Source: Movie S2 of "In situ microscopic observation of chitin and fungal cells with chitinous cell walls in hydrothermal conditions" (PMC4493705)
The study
The authors use an optical microscope fitted with a high-temperature, high-pressure sample chamber to watch chitin flakes and fungal cells, whose walls contain chitin, while they are heated in water.

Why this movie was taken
It films cells of a deep-sea yeast, Cryptococcus liquefaciens strain N6 (about 5 µm across), in water. Before heating, the cells were left overnight in the chamber to adhere to its lower diamond window, and excess cells were washed out. Colour-camera transmitted-light view, single panel, no stain or fluorescent marker. The upper label gives temperature and pressure (100 °C, 24 MPa in the first frame; 271 °C, 25 MPa in the last usable one); nominal pressure is a constant 25 MPa. Heating was about 40 °C/min between 50 and 230 °C. Playback is 40 times real speed. Scale bar 50 µm. The green text at the bottom is probably a camera overlay, not a clock. Water in the chamber convects strongly during heating.

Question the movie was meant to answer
Does the appearance of the yeast cells change as the water is heated under pressure, and if so how and at what temperatures?

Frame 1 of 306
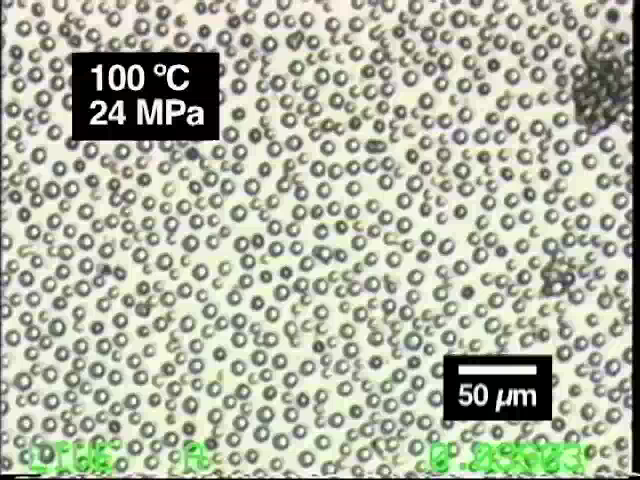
The yeast cells form a dense, mostly single layer on the diamond window, each probably now a dead cell held in shape by its wall. In life, *Cryptococcus* encloses its membrane and crowded cytoplasm in a wall of glucans, chitin, its deacetylated form chitosan, and mannoproteins (PMC9949634), which resists turgor and sets the rounded form. *C. liquefaciens* is also known to make a large polysaccharide capsule outside the wall (PMC3257238). In other yeasts, heat well below 100 °C kills within minutes by denaturing proteins and making membranes leaky. This movie carries no viability marker, so death here is inferred.

The cell bodies are still intact in outline: nearly all are round and separate, with a dark rim around a bright centre and about 10 µm from one centre to the next. Such even spacing could reflect capsules or surface charge keeping cells apart as they settled, but no capsule is visible. The unstained contrast arises because wall and contents refract light more strongly than water, so the cells still hold dense material. Some appear as darker discs or incomplete crescents, perhaps from differences in contents, size or focal height. Two clumps near one edge show that some cells stick to each other as well as to the window.

Pressure keeps the water liquid as the temperature climbs. The experiment asks how long this body survives: the wall polymers by hydrolysis, the coagulated contents by dissolution or browning. Fading, shrinkage, colour change or detachment would each point to a different failure, though convection could also dislodge intact cells.

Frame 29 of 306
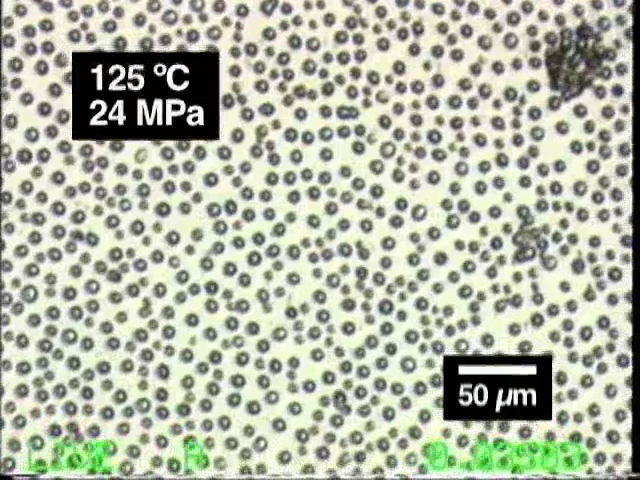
The cell bodies come through 100 to 125 °C without visible breakdown. They remain separate and round, and I see no bursting, browning or general loss of cells. The walls evidently still hold their shape at autoclave-like temperatures, which fits known behaviour: glucan and crystalline chitin, bonded in tight networks, resist brief heating of this kind.

Across the whole layer, mostly from about 113 to 122 °C, bright centres shrink and cells become smaller, darker discs. This is probably mainly a focus shift, because the crescents become closed rings and the clumped cells sharpen at the same time. Real shrinkage or further protein coagulation, which would alter how the contents refract light, could contribute but cannot be separated here. The earlier crescents therefore look more optical than biological.

Neighbouring cells and both clumps shift together by roughly 27 µm, keeping their arrangement. That suggests the window or stage moved while wall-to-diamond adhesion held against convection.

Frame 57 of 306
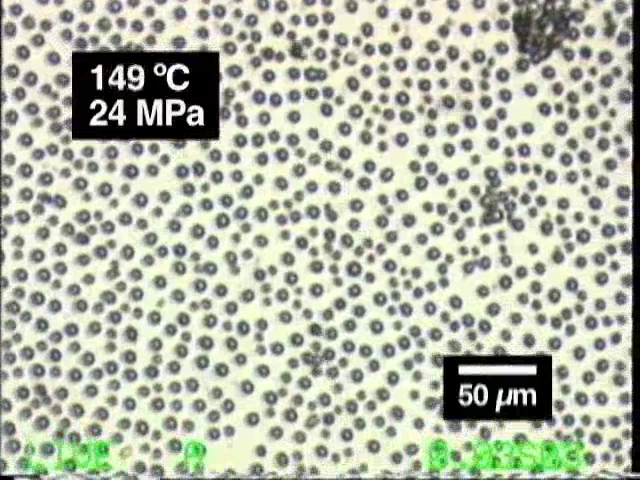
The cell bodies still resist breakdown as the water warms from 125 to 149 °C. Followed individually, the cells stay round and separate; I see no bursting, browning or clear wave of detachment. Their walls evidently keep enough linked polymer to hold shape through this roughly half-minute ramp. In other fungi, autoclave-range water extracts some mannoprotein and soluble glucan while leaving a wall skeleton, so such losses could be hidden here.

The bright centres keep narrowing, most clearly in the few cells that had been open, pale rings and by about 137 °C match their neighbours. Slow focus drift still explains this best. Hot water also expands and refracts less, so retained contents would stand out more strongly. Coagulation or slight shrinkage remains possible.

The layer and both clumps drift about 30 µm together with neighbour positions kept, again pointing to window or stage movement rather than failed adhesion.

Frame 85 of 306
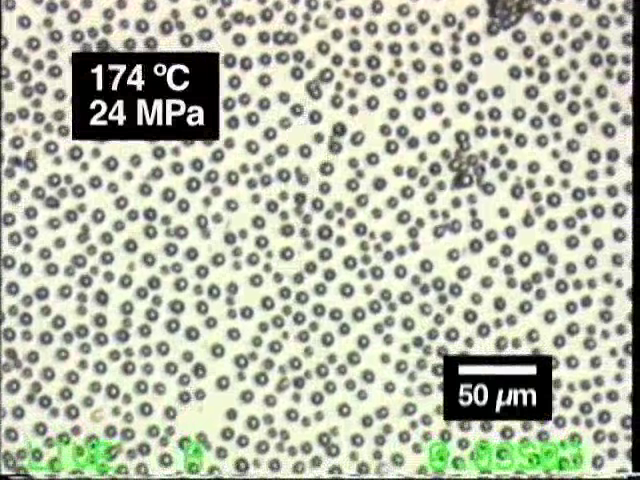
The yeast bodies still hold together as the water warms from 149 to 174 °C. Cells around the smaller clump can be matched one for one, still round and separate, with no bursting or layer-wide browning. In other work, hot water in this range starts to hydrolyse amorphous polysaccharides and dissolve protein; brewer's yeast wall material lost about a third of its mass in minutes at 180 °C (PMC10146781), while crystalline polymers such as chitin resist longer. Internal losses may therefore have begun, but enough wall and dense material remains to give each cell a strong outline.

The whole layer pales for a single frame at 166 °C and has its former contrast back about 1.3 seconds later. Dissolved contents could not return that way, so this was an optical jolt, probably focus. Over the next several seconds the bright centres widen again to about their size before the earlier narrowing, which makes coagulation or shrinkage less likely as its main cause.

The fixed layer again drifts as a unit, by about 30 µm. A few profiles change place over it, probably loose cells carried by convection, while their attached neighbours keep their grip on the diamond.

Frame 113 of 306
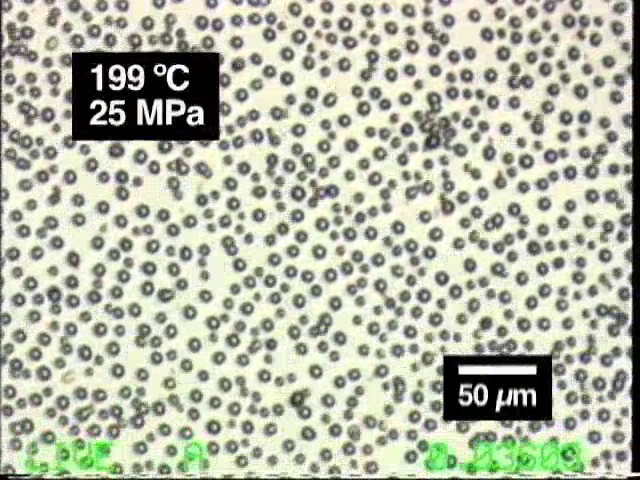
The yeast bodies keep their form from 174 to 199 °C, so the load-bearing part of the wall has not failed. Around the smaller clump, nearly all attached cells can be matched. They stay round and separate, with dark rims and bright centres and no layer-wide browning or fading. A close pair below the clump also stays together. Hydrolysis of soluble wall polymers and denatured protein has probably gone further in this roughly 40-second ramp, but cross-linked glucan and chitin could still keep the outline while small fragments leak out unseen.

The clearer change is traffic above the layer. From about 187 °C, and more by 195 to 199 °C, blurred dark profiles appear and change place between frames. These are probably loose cells or small aggregates carried by convection. Weakening of adhesive surface polymers could be releasing cells elsewhere, but stronger flow alone would also do this, and I see no clear gaps opening here. The attached layer drifts about 30 µm as a unit, as before.

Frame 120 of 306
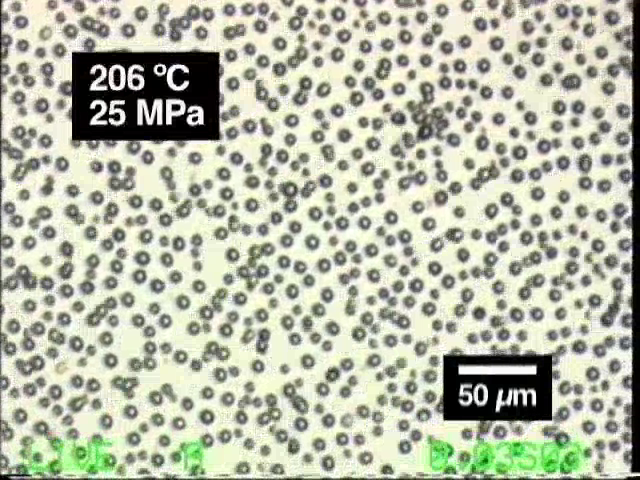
The attached yeast bodies still keep their shape from 199 to 206 °C, but many more loose cells are now passing among them. In roughly ten seconds, dark profiles appear beside or between fixed cells as short chains, doublets and elongated shapes, then are gone or elsewhere in the next frame. They are too brief to be budding or fusion. Each is probably one or a few cells moving close to the window, some drawn out or repeated by the time-lapse blending of frames.

Most are about as sharp and dark as attached cells, so loose cells also keep dense contents and a wall firm enough to survive the flow. Their growing number fits progressive release, perhaps as hydrolysis weakens adhesive mannoproteins or polysaccharides before the structural wall fails, but stronger convection could do the same. Nearly all fixed neighbours can still be matched and no clear gaps open, so the source is probably outside this field. The anchored layer and smaller clump drift about 10 µm together, with no layer-wide fading or browning.

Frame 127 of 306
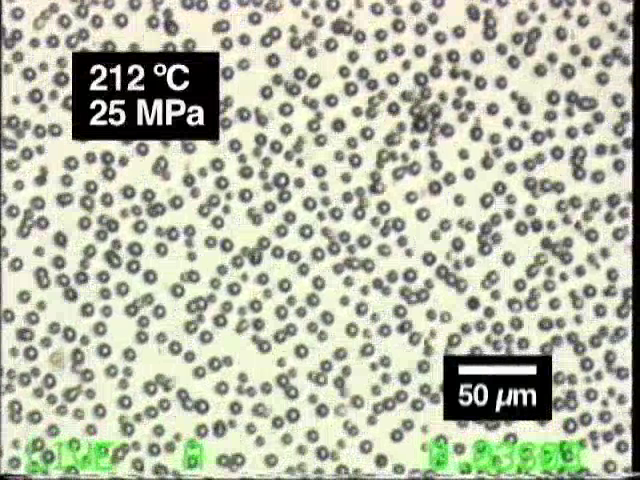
The attached yeast bodies show no structural change from 206 to 212 °C, so over roughly nine more seconds of heating their walls still carry the cell's form. Most fixed cells can be matched, including one unusually dark disc near the scale bar that keeps its density, and none visibly swells, bursts or empties. Hydrolysis is probably continuing within the wall and coagulated contents, but has not yet removed enough material to weaken the outlines.

A few pale, faintly brownish rings lie among the dark cells and move with the layer. They were already there at 206 °C, so they are not new casualties; they may be walls that have lost dense contents, or debris.

Loose cells keep passing as brief doublets and chains, and in growing numbers: the share of profiles with no counterpart in the next frame rises from about 12 to 15%. More release or stronger flow would both do this. No lasting gaps open among the fixed cells, which drift about 7 µm together, so adhesion here still holds and the loose cells probably still come from elsewhere.

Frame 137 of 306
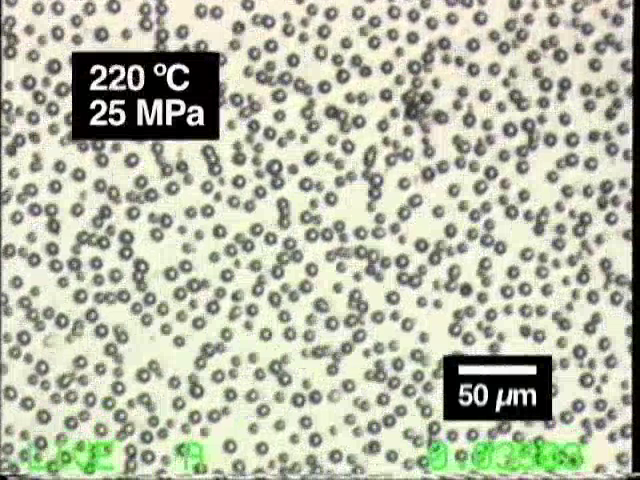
The attached yeast bodies still carry their own shape from 212 to 220 °C, so another roughly 12 seconds of heating has not brought their walls to failure. Fixed cells around the smaller clump keep their neighbours, dark rims and bright centres, and the unusually dark disc near the scale bar is still dense. None visibly swells, empties or browns. Hydrolysis probably continues to trim the more soluble glucan and mannoprotein, leaving enough cross-linked glucan and chitin to hold the outline.

Loose-cell traffic is now the heaviest so far, with nearly a fifth of profiles having no counterpart from one frame to the next. Short chains appear beside the clump and then below it, crossing gaps between fixed cells, and are largely gone or rearranged within a second or two. They could be single cells recorded at successive positions along a flow path, or small groups that really travel joined; frames 1.3 seconds apart cannot separate these. More profiles also lie close to a fixed neighbour than before, so some loose cells may be stopping there. The fixed neighbours stay put and the layer drifts only about 10 µm as a unit, so the stream does not show that adhesion here is failing.

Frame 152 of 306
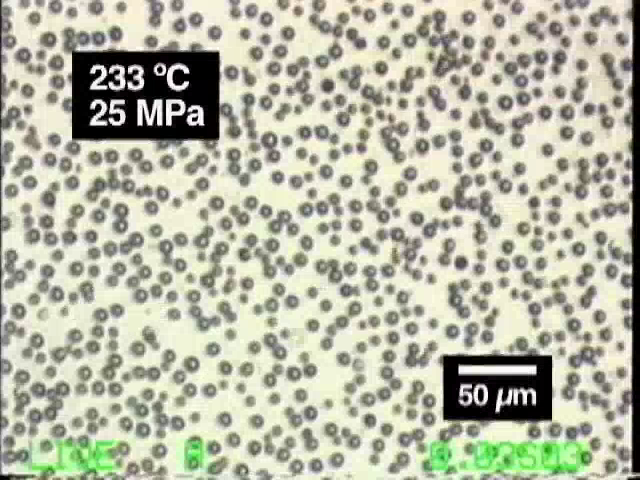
The loose yeast bodies now come to rest, and many end up touching cells already on the diamond. Profiles without a counterpart in the next frame fall from about a sixth to a few percent by 232 °C, and doublets and short chains that used to vanish within a second or two now stay and move with the layer. A pair near the smaller clump moves as a unit, meets a fixed pair at 227 °C and remains there, so at least some loose cells travel joined. The flow may have weakened, or softened surface polymers may have let cells come closer and stick; the capsule and outer wall would be the likely sites.

The smaller clump changes shape at about 228 °C. Compact at 227 °C, it smears in one frame, opens into a curved chain of touching cells, and by 232 to 233 °C has drawn into a branched group about 15 to 20 µm away. Its cells therefore lose their hold on the old site more than on each other. A cell or group arriving in the flow may have knocked it loose.

Most single cells keep their neighbours while drifting about 17 µm together, and stay round, so their structural walls still hold.

Between 231 and 232 °C, in a single frame, bright centres narrow across the layer and many cells become smaller, greyer discs. Contents or wall could be changing, but so sudden and uniform a shift resembles the earlier refocusing.

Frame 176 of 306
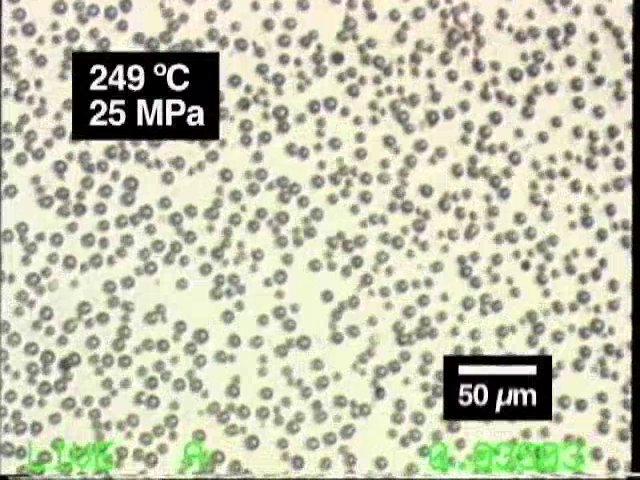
The yeast bodies are probably losing their grip on the diamond before their walls fail. Most keep their neighbours as the layer drifts about 18 µm, but a growing number shift a few micrometres on their own and come to touch others, so that by 249 °C nearly two thirds have a neighbour within 9 µm, up from about half at 233 °C. The clear space below the centre widens because cells move to its edge and line up there in chains; the number of bodies in view does not fall. Hydrolysis of a capsule or other surface polymers could both free the cells and let them pack closer, but the movie shows only the movement, and gentle flow may drive it.

The unusually dark disc near the scale bar changes at about 241 °C: a smaller, dense disc appears about 40 µm away in one frame, while over the next few seconds the original place is left to an ordinary ring. A dense body may have rolled off a cell beneath it.

The bright centres stay narrow, apart from a slight widening near 247 °C. Meanwhile the summed darkness of the layer falls by about a fifth between 233 and 249 °C, mostly after 245 °C, with no fall in cell number. Proteins and amorphous glucans may now be dissolving, which would lower refractive contrast, but part of the late drop coincides with that focus change. Outlines remain round, with no visible bursting or collapse, so the load-bearing wall still seems to hold.

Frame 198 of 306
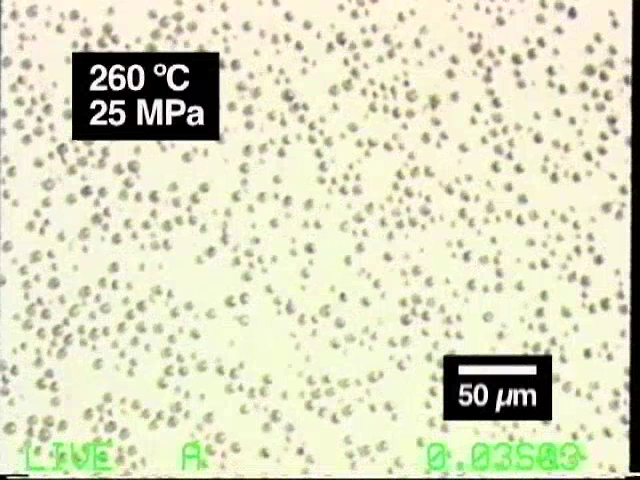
The yeast bodies now lose substance and slide about on the diamond at the same time, the first sustained sign of breakdown. Between 249 and 260 °C the summed darkness of the layer falls by about 60%, and cells go from thick dark rings to smaller, paler discs and crescents, the smallest to dots. The number of bodies stays about the same, so this is thinning of each one and not cells being carried away.

Near 250 °C, hot water is known to hydrolyse protein and amorphous glucans quickly. Their fragments could leak out through a loosened wall, lowering refractive contrast while the remaining wall shrinks or thins. Smaller cells, with less material, would fade first. I see no bursting, so the loss looks like gradual erosion.

The layer also rearranges more than at any earlier step. Cells shift individually by several micrometres, the clear spaces widen with cells lined along their edges, and after allowing for the common drift only about a quarter of positions at 260 °C match those at 249 °C, little above chance. By 259 °C the movement nearly stops. Loss of the last adhesive polymer, shrinking contact areas and flow could each contribute, and no marker separates them.

Crescents appear for one frame at about 252 °C and return from about 257 °C, so focus or illumination also changed and true shrinkage cannot be measured. But the fading has built for more than 20 seconds without recovering, making the paling at 249 °C more likely an early sign of real loss.

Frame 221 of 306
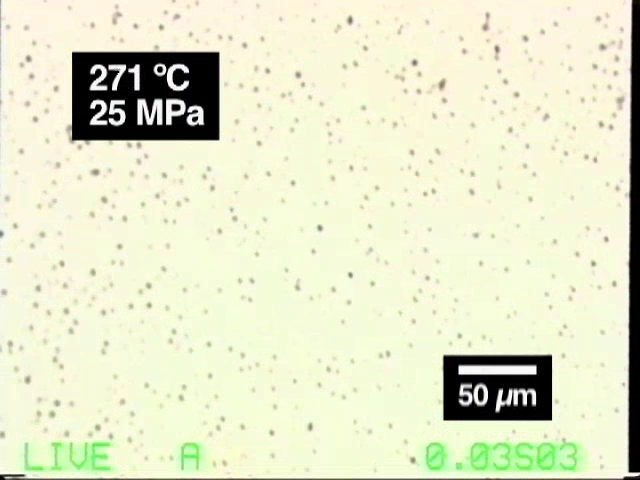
The yeast bodies now lose most of their visible substance, so this is probably where their walls stop protecting them. Over about 30 seconds of heating, matched cells go from discs to crescents at 261 to 264 °C, then to small solid dots by 268 to 271 °C, and well over half drop out of view. Sliding has almost stopped: neighbours keep their arrangement while drifting about 14 µm together, and about four fifths of the dots at 271 °C sit where a cell sat at 260 °C, so most bodies fade in place instead of washing away. The loss continues steadily as the crescents come and go, so refocusing cannot explain it all and true shrinkage is now likely.

Hydrolysis has probably cut enough cross-linking glucan for fragments and coagulated protein to dissolve outward. I see no bursting or browning.

The initially darkest cells last longest: about two thirds of the darkest quarter at 260 °C are still visible at 271 °C, against fewer than one in ten of the palest half. That is expected if bodies with more material take longer to dissolve. The remaining dots, perhaps half the earlier width, may be collapsed chitin-rich wall, since a chitin flake filmed in the same chamber keeps its outline beyond 380 °C, or condensed contents. Transmitted light cannot tell which.

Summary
A yeast body keeps its form because cross-linked glucan, chitin and chitosan surround dense contents, while surface polymers, probably including a capsule, hold it to neighbours and diamond. These cells are probably dead from the start, so the movie tests materials, not physiology. From 100 to about 227 °C (roughly the first 3.2 minutes, from playback speed), attached bodies stay round, and most ring changes are optical. A few loose bodies pass from about 165 °C, many from 187 °C and most at 211 to 223 °C; by about 232 °C they have largely settled, many touching attached cells. Near 228 °C a small clump opens and regroups. From about 242 °C bodies shift individually and pack closer, most strongly at 252 to 259 °C, without falling in number. Substance goes over the same range: weakly by 249 °C, about 60% of the remaining darkness between 249 and 260 °C (about 4.4 minutes), and by 271 °C (4.9 minutes) mostly small dots remain. No bursting or browning is seen. Probably hydrolysis loosens surface polymers first, then opens the wall enough for contents to dissolve outward.

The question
Yes, appearance changes, and the movie answers partly. Bodies at 174 and 212 °C (frames 85 and 127) still resemble those at 100 °C (frame 1) apart from focus. The narrowing at 232 °C came in one frame and wide bright centres returned for one frame at 252 °C, so it is not secure damage. Sustained paling begins around 245 to 249 °C (frames 170 to 176), is strong by 260 °C (frame 198), and severe shrinkage and loss are clear by 271 °C (frame 221), when about 40% of bodies are still detectable. The later frames continue the fade: few specks remain at 300 °C, their identity unknown. Rapid heating makes these onsets rate-dependent, and refocusing blurs the exact start and size change. The movie cannot show whether wall or contents failed first.

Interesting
Cells began evenly spaced about 10 µm apart, then settled, slid and came into contact before they faded. A capsule that holds cells apart and to the diamond may hydrolyse first, leaving stickier walls. Confidence in the movement is high, in the cause low, since flow and settling loose cells also bring contact. Test: compare acapsular and capsulated cells at 210 to 250 °C without strong flow, with capsule stained in quenched samples.

The palest bodies vanished first and the darkest lasted longest. Smaller mass may simply dissolve sooner, or mother cells may have thicker walls than young buds. I am fairly confident of the order, less of the cause, because pale bodies also lose visibility sooner. Test: sort cells by size and age, stain chitin beforehand, and track each during slow, focus-locked heating.

The yeasts faded far below the temperatures at which the paper's other samples disappear: outlines of *F. velutipes* persist to about 385 °C and a chitin flake to 390 °C. The fading here is therefore probably loss of contents and glucan, not of crystalline chitin; *Cryptococcus* walls are known to hold more chitosan than chitin (PMC9949634), which may resist less, and thin walls may be hard to see. Confidence is moderate. Test: quench at 265 to 271 °C, then use electron microscopy, Raman spectroscopy and chitin-binding probes on the dots, comparing isolated walls and chitosan-poor mutants.

